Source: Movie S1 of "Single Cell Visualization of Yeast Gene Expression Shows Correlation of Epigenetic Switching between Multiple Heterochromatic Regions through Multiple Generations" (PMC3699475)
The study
The authors put fluorescent reporter genes next to silenced regions of the Saccharomyces cerevisiae genome (HMR, HML and a telomere) and follow single cells and their descendants by time-lapse microscopy, to test whether and how reporter expression changes over generations.

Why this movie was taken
It shows the control strain, Euchromatin/Euchromatin (FUY257), in which both reporters sit outside the silenced regions: HTB1-EGFP at TRP1 (chromosome IV) and HTB1-2x mCherry at HIS3 (chromosome XV). HTB1 encodes histone H2B. This file is the DIC (transmitted light) channel only, so no fluorescence is shown; a separate movie has the merged channels. One panel. Cells were grown in YPD at 30°C to early log phase, then imaged in a microfluidic plate with a 40x, NA 1.3 objective; the method places a single cell at the centre of the field. The printed clock runs from 0 to about 16 h 38 min. The frame interval for this file is not stated, and there is no scale bar.

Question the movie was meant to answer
What do control cells and any descendants do over the recording, as seen in DIC: do they divide, when, and where in the field?

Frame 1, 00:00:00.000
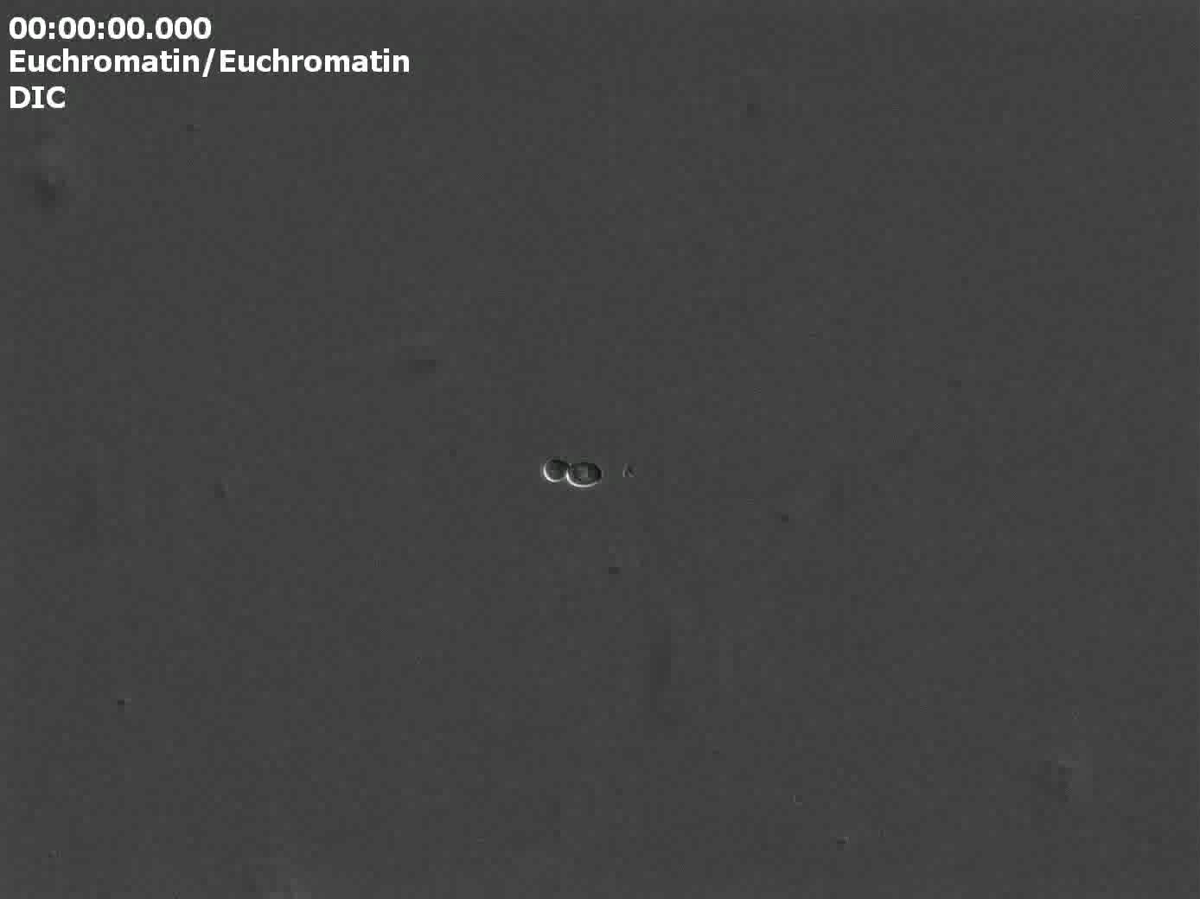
A budding yeast cell multiplies by growing a bud: in G1 the mother commits to a cycle (Start), polarises actin and secretion to one site on its cortex, and builds the daughter there while DNA is copied and packaged with new histones. The nucleus then divides through the bud neck, and a septum is laid down and digested to free the daughter. In rich glucose medium at 30°C a cycle usually takes about 90 minutes, with daughters often slower because they are born small. In this control strain both H2B reporters sit in euchromatin, so Sir-based silencing should not act on them. DIC shows no reporter, only refractive-index differences at cell edges and inside the cells, so what can be followed here is growth and division, the pedigree on which the expression analysis rests.

The founder is already partway through budding or has just finished: a rounder body abuts a slightly larger oval one, most likely a large bud and its mother. A daughter that has completed cytokinesis but not yet detached would look the same, as neither septum nor nuclei can be resolved. No other cells are evident nearby, so descendants should be traceable to this pair. One frame cannot show whether it is growing.

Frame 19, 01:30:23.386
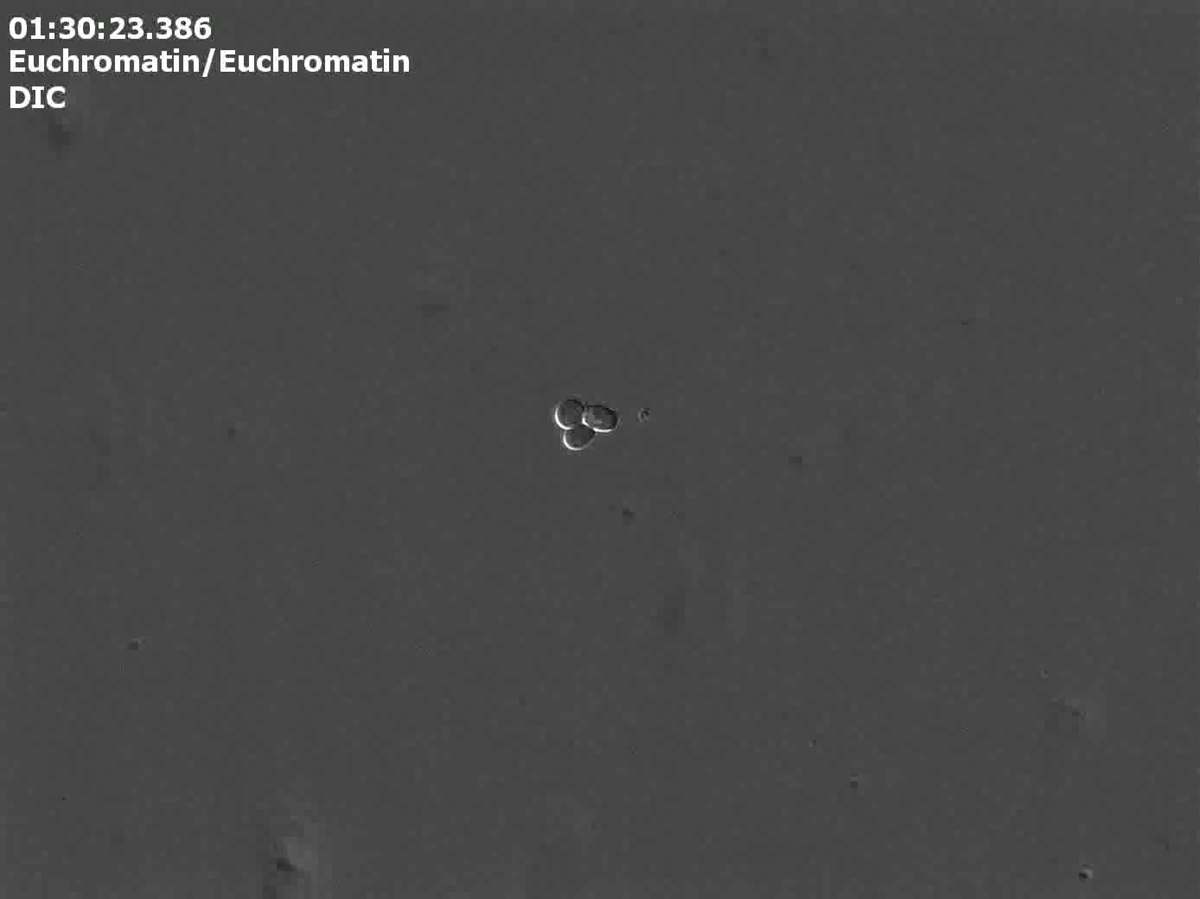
The larger, oval founder passes Start and builds a new daughter. Its bud is visible from about 20 to 25 minutes in the crook between the two founders and nears its parent's size by 1:30. Behind this, Cdc42-polarised actin cables probably deliver membrane and wall material while the genome replicates.

DIC alone leaves the parent in doubt, because the bud touches both founders. In the merged companion movie of this field, both founders already have separate nuclei at 0:00. By 0:40 the oval cell's nucleus has swollen and moved to the junction, with the brighter H2B-EGFP signal. By 1:20 that signal has roughly halved and the bud holds a nucleus, while the rounder cell's nucleus has changed little. The oval cell has therefore divided.

The rounder cell stays unbudded and visibly enlarges, as expected of the smaller daughter from the previous division: daughters take longer to pass Start than mothers (PMC2756959). Budding beside the previous division site would fit the axial pattern of haploid yeast, but one bud cannot establish it.

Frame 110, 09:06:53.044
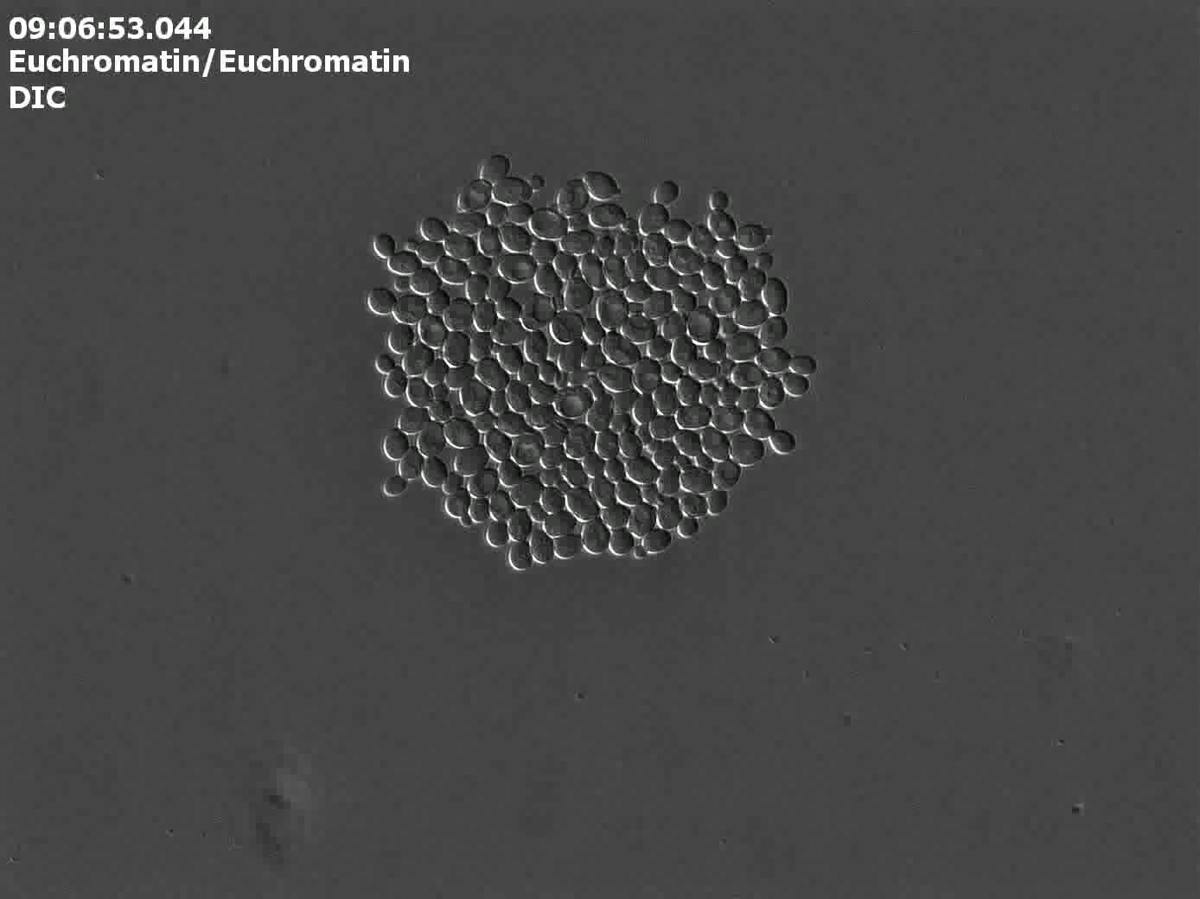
The descendants multiply exponentially, each finished cycle yielding a mother and a daughter that both bud again. At about 1:35 both founders bud almost together: the oval mother for the second time, some 75 minutes after its first bud, and the rounder daughter for the first time, after a long unbudded period. The first new daughter buds at about 1:55. The oval cell's second bud forms at its outer tip, away from the previous site, which does not fit strictly axial budding.

Counting visible buds, the clone goes from 3 bodies to about 7 by 2 h 46 min, 13 to 14 by 4 h, mid-twenties by 5 h 21 min and roughly 200 now: a doubling about every 75 to 80 minutes, with no sign of slowing. Nutrients are therefore probably not yet limiting. Small buds, large buds and unbudded cells coexist, so the cycles are out of phase, as expected when small daughters spend longer in G1.

Daughters stay beside their relatives, and new growth pushes neighbours outward into a compact, mostly single-layered colony, probably kept flat by the chamber. Individual lineages can no longer be read from this frame alone.

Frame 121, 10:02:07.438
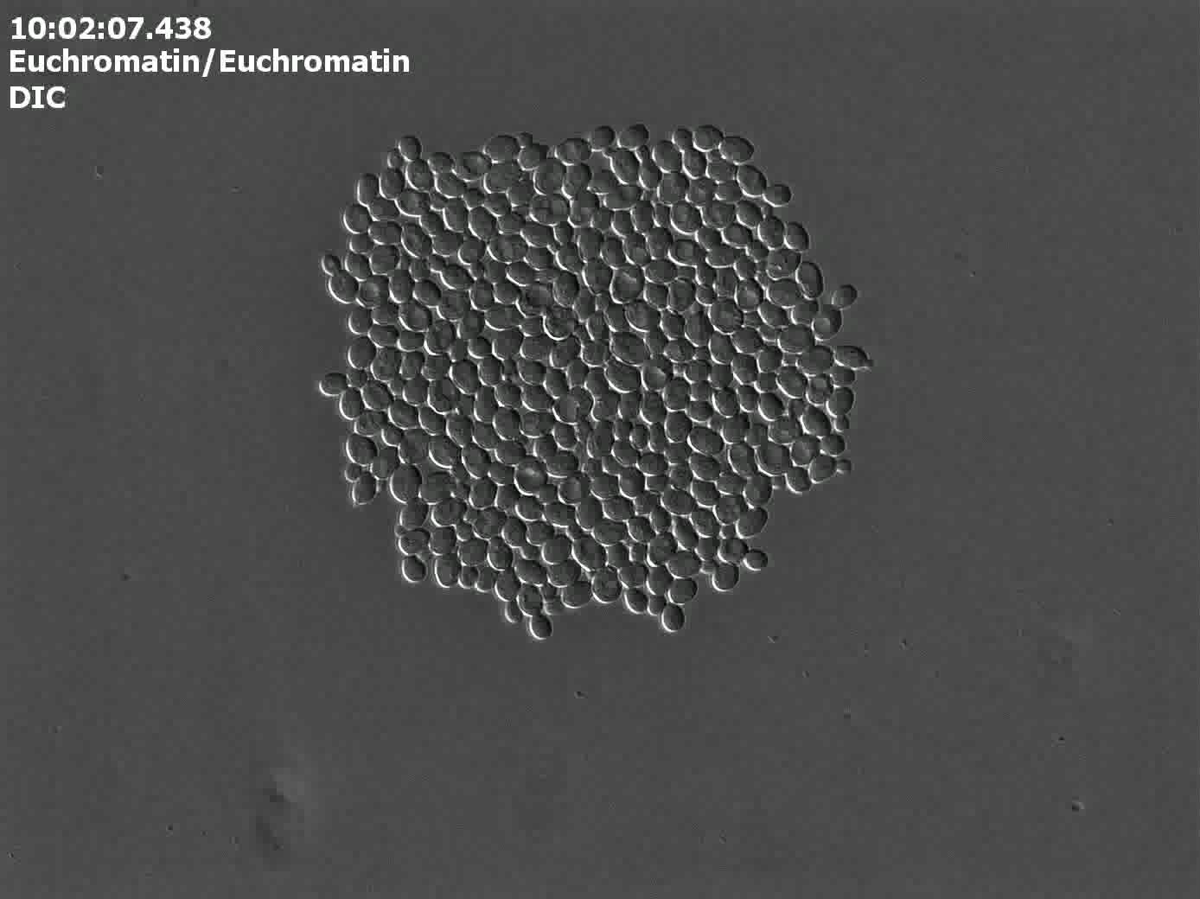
The clone keeps growing almost exponentially, and its interior cells take part. The colony's area rises steadily by about 55% in 55 minutes, which at similar packing means roughly 200 bodies becoming a little over 300. That corresponds to a doubling time of about 85 to 90 minutes, near the earlier 75 to 80. The difference is within the uncertainty of the outline, so I would not call it slowing.

The cells at the rim, perhaps a quarter of the clone, are too few to have produced about 100 new bodies in less than one cycle. Cells deep in the colony must therefore still be passing Start and budding, so glucose probably still reaches them through this thin layer.

Turgor-driven growth of buds shoves neighbours outward on all sides, moving the margin by about two cell widths. Chains that projected from the edge are absorbed as siblings fill the gaps, while new buds extend beyond them. On the lower right rim, an unusually large cell puts out a bud at about 9:37, which grows rapidly outward. No cell leaves the clone, so descendants remain near their relatives, although neighbours are not necessarily sisters.

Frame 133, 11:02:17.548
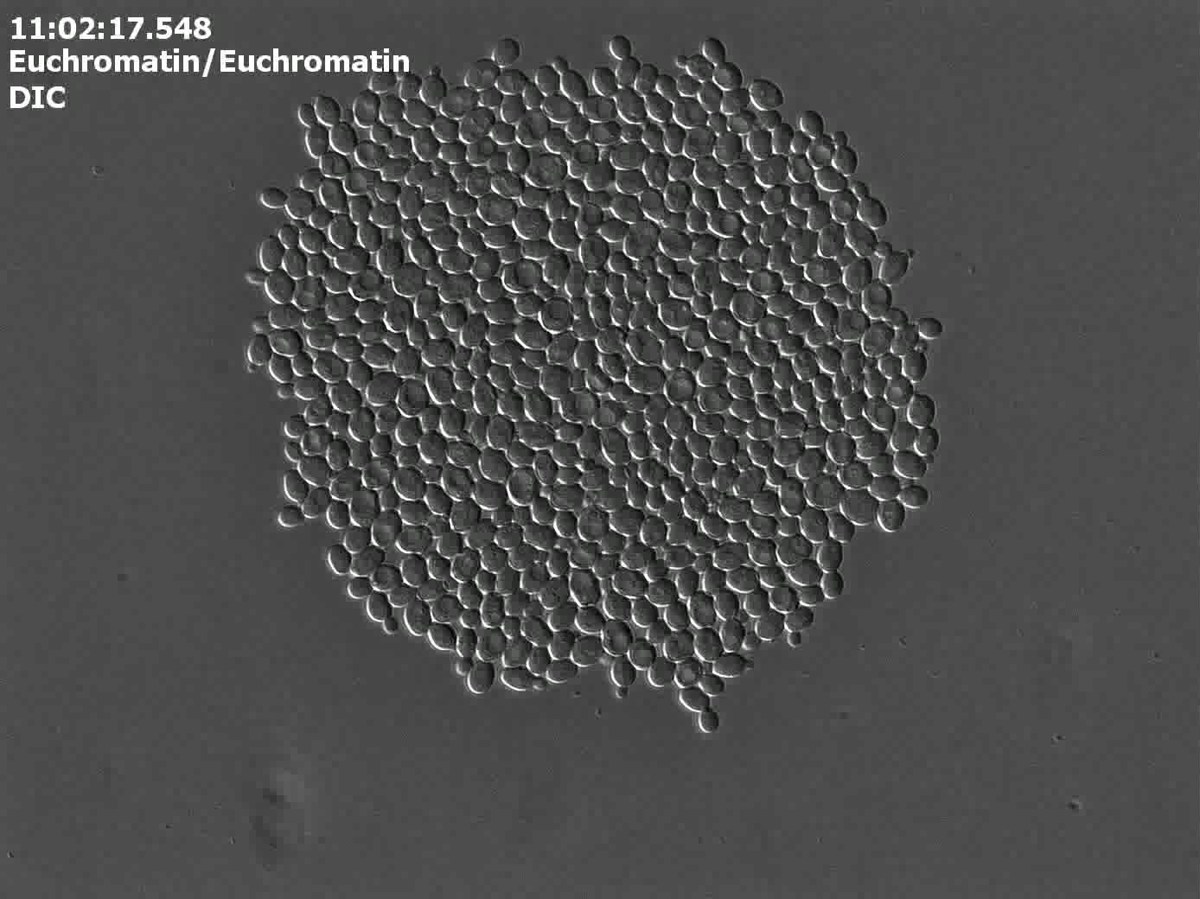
The clone is still in exponential growth, and its whole area contributes. The occupied area rises by roughly 65 to 75% in 60 minutes with similar packing, so a little over 300 bodies become about 500 to 550. That is a doubling in about 75 to 80 minutes, which supports my reading that the previous interval was not a real slowdown.

The margin advances about three cell widths, compared with two before. Growth limited to a rim of fixed depth would move the edge at a constant speed; this acceleration is what happens when interior buds also push and the displacements add up toward the edge. Glucose and oxygen are therefore probably not yet limiting at the centre.

At the lower margin, a rim cell puts out a small bud by about 10:22, which approaches its parent's size by 11:02, a pace typical of S to M phase in rich medium. Around it, neighbours fill the notches, so the clone becomes rounder. It remains mostly one layer, and no cells are seen to disperse.

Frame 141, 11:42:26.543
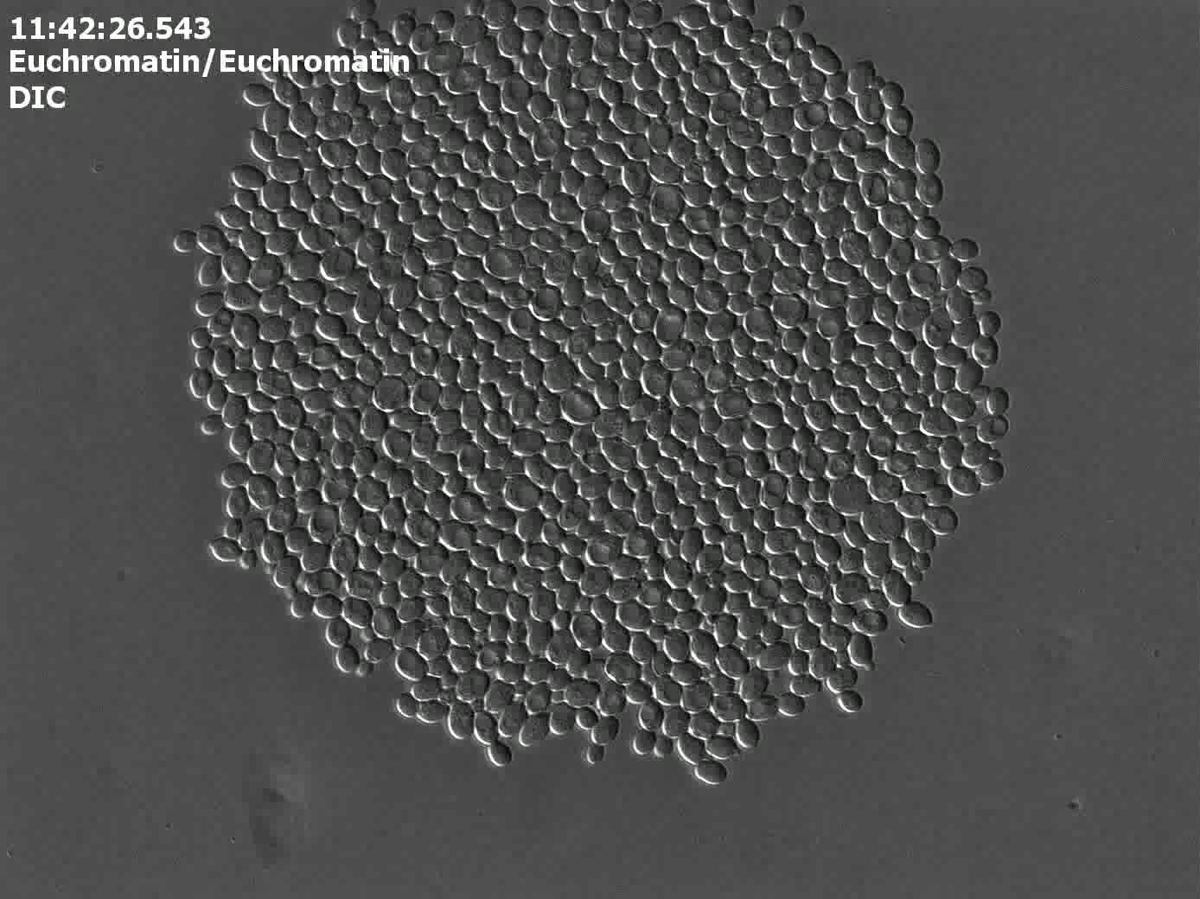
The clone keeps doubling, and it has now outgrown the top of the imaged field. Its full width increases by nearly 20% in 40 minutes; if the hidden upper part kept pace, area rises about 40%, implying roughly 700 to 780 bodies and another doubling of about 80 minutes. The margin gains a little over two cell widths, slightly faster than before, so growth throughout the clone still fits better than growth confined to its rim.

Rim cells show the cycle directly. On the lower left margin, a small bud present at 11:02 approaches its parent's size by about 11:30, while a nearby projecting cell puts out a new bud at about 11:27. Neighbours thus remain out of phase.

One budded cell near the lower right margin behaves differently. It is the large cell that began a bud at about 9:37; the bud now matches or exceeds its mother, yet growth continues without separation. In the companion movie at 11:22 the two bodies share one large nucleus near the neck, so nuclear division has stalled. From about 11:27, some descendants at the upper edge are pushed beyond view, so later visible counts will underestimate the clone.

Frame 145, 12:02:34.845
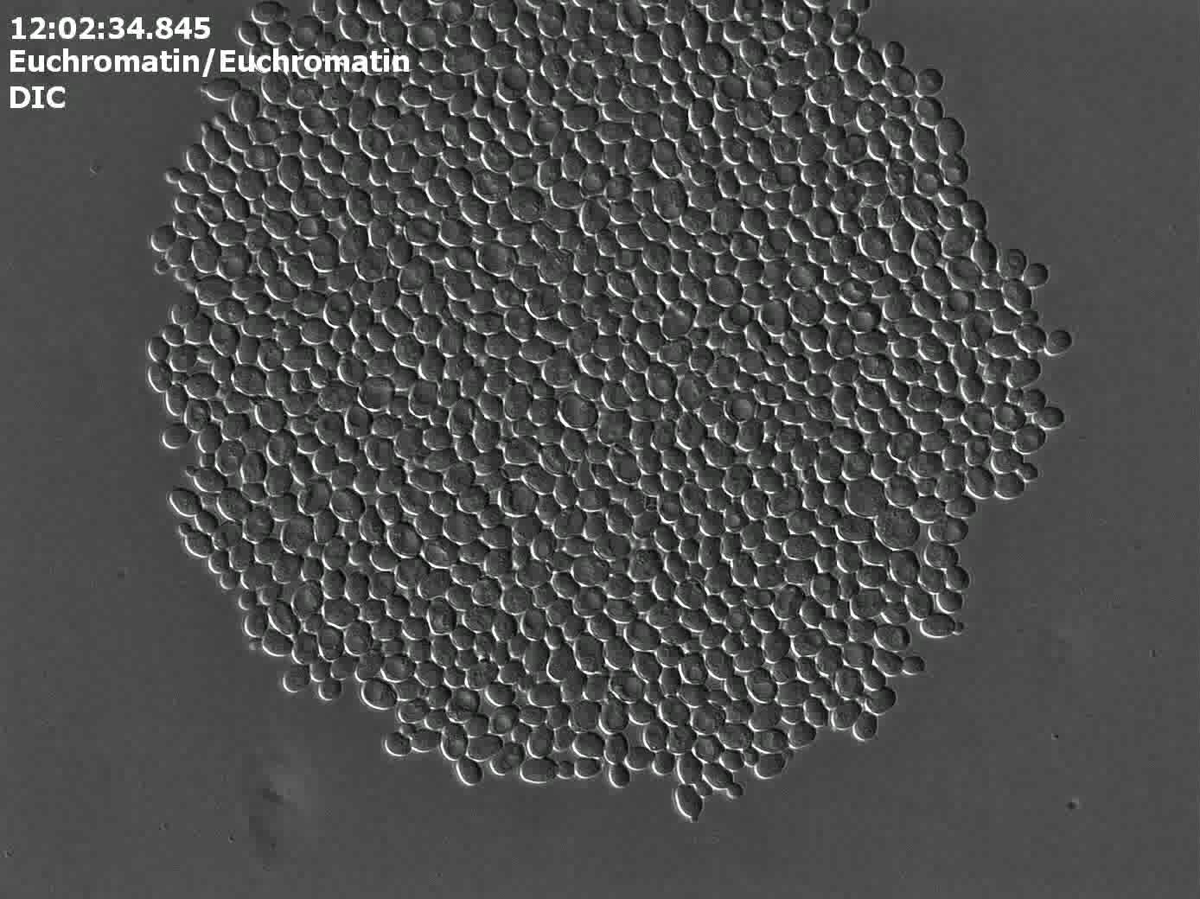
The clone keeps doubling without a visible pause. Its width grows by about 10 to 11% in 20 minutes, which fits the 75 to 80 minute doubling and puts the whole clone near 850 to 930 bodies if its hidden upper part kept pace. Expansion is uneven: on the right flank, projecting cells and their buds carry the margin out by about two cell widths, while the lower edge gains little more than one, probably because local cycles and bud directions differ. The notch in the lower margin largely fills.

On the lower left rim, a small bud present at 11:42 nearly matches its parent by 12:02, and a nearby cell's outward-facing bud enlarges, consistent with polarised wall growth into free space.

The large mother and bud near the lower right margin stay joined, both now far larger than their neighbours. In the companion movie at 12:02 they still hold a single oversized H2B-labelled nucleus, inside the bud near the neck, with a faint strand reaching back into the mother. This is a cell stalled with a large bud while its mass keeps rising. A persistent DNA-damage or spindle checkpoint could do this, as could entangled chromosomes; neither movie identifies the cause.

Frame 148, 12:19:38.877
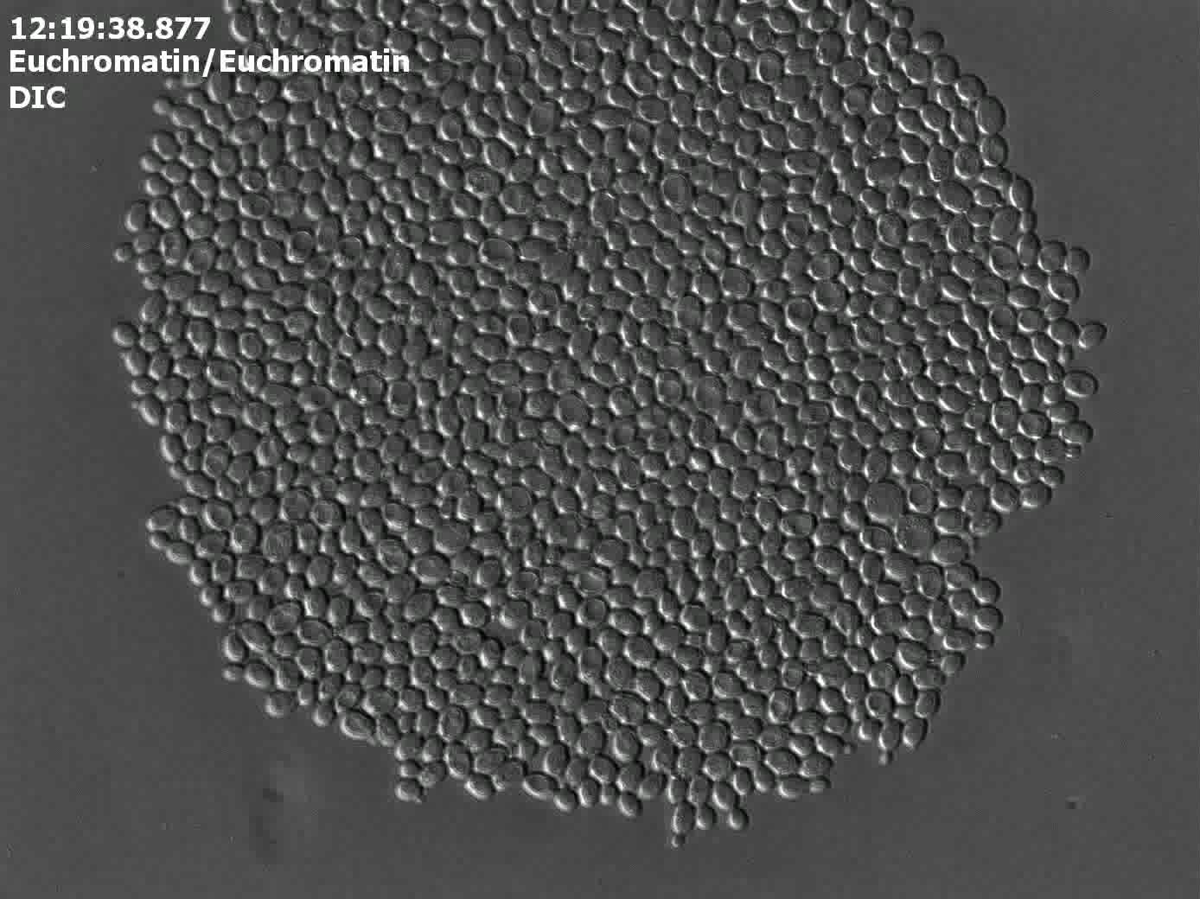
The clone keeps growing at the same pace. Its width increases by 7 to 8% in 17 minutes, about 15% in area, so the doubling time remains near 80 minutes and the whole clone probably reaches about 1,000 bodies if its hidden part kept up. Both flanks advance a little over one cell width. The focal plane shifts at the end, so the altered cell outlines should not be read as a change in shape.

At the lowest tip, a cell that was just beginning to protrude at 12:02 carries a distinct small bud by 12:19. On the lower left rim, another tiny bud enlarges. These cells have recently passed Start and are probably in S phase, directing secretion into the bud.

The stalled mother and its oversized bud on the right are carried outward together, still unseparated. A notch persists at the rim beside them; perhaps their failure to divide leaves fewer descendants to fill it, though chance bud directions could do the same.

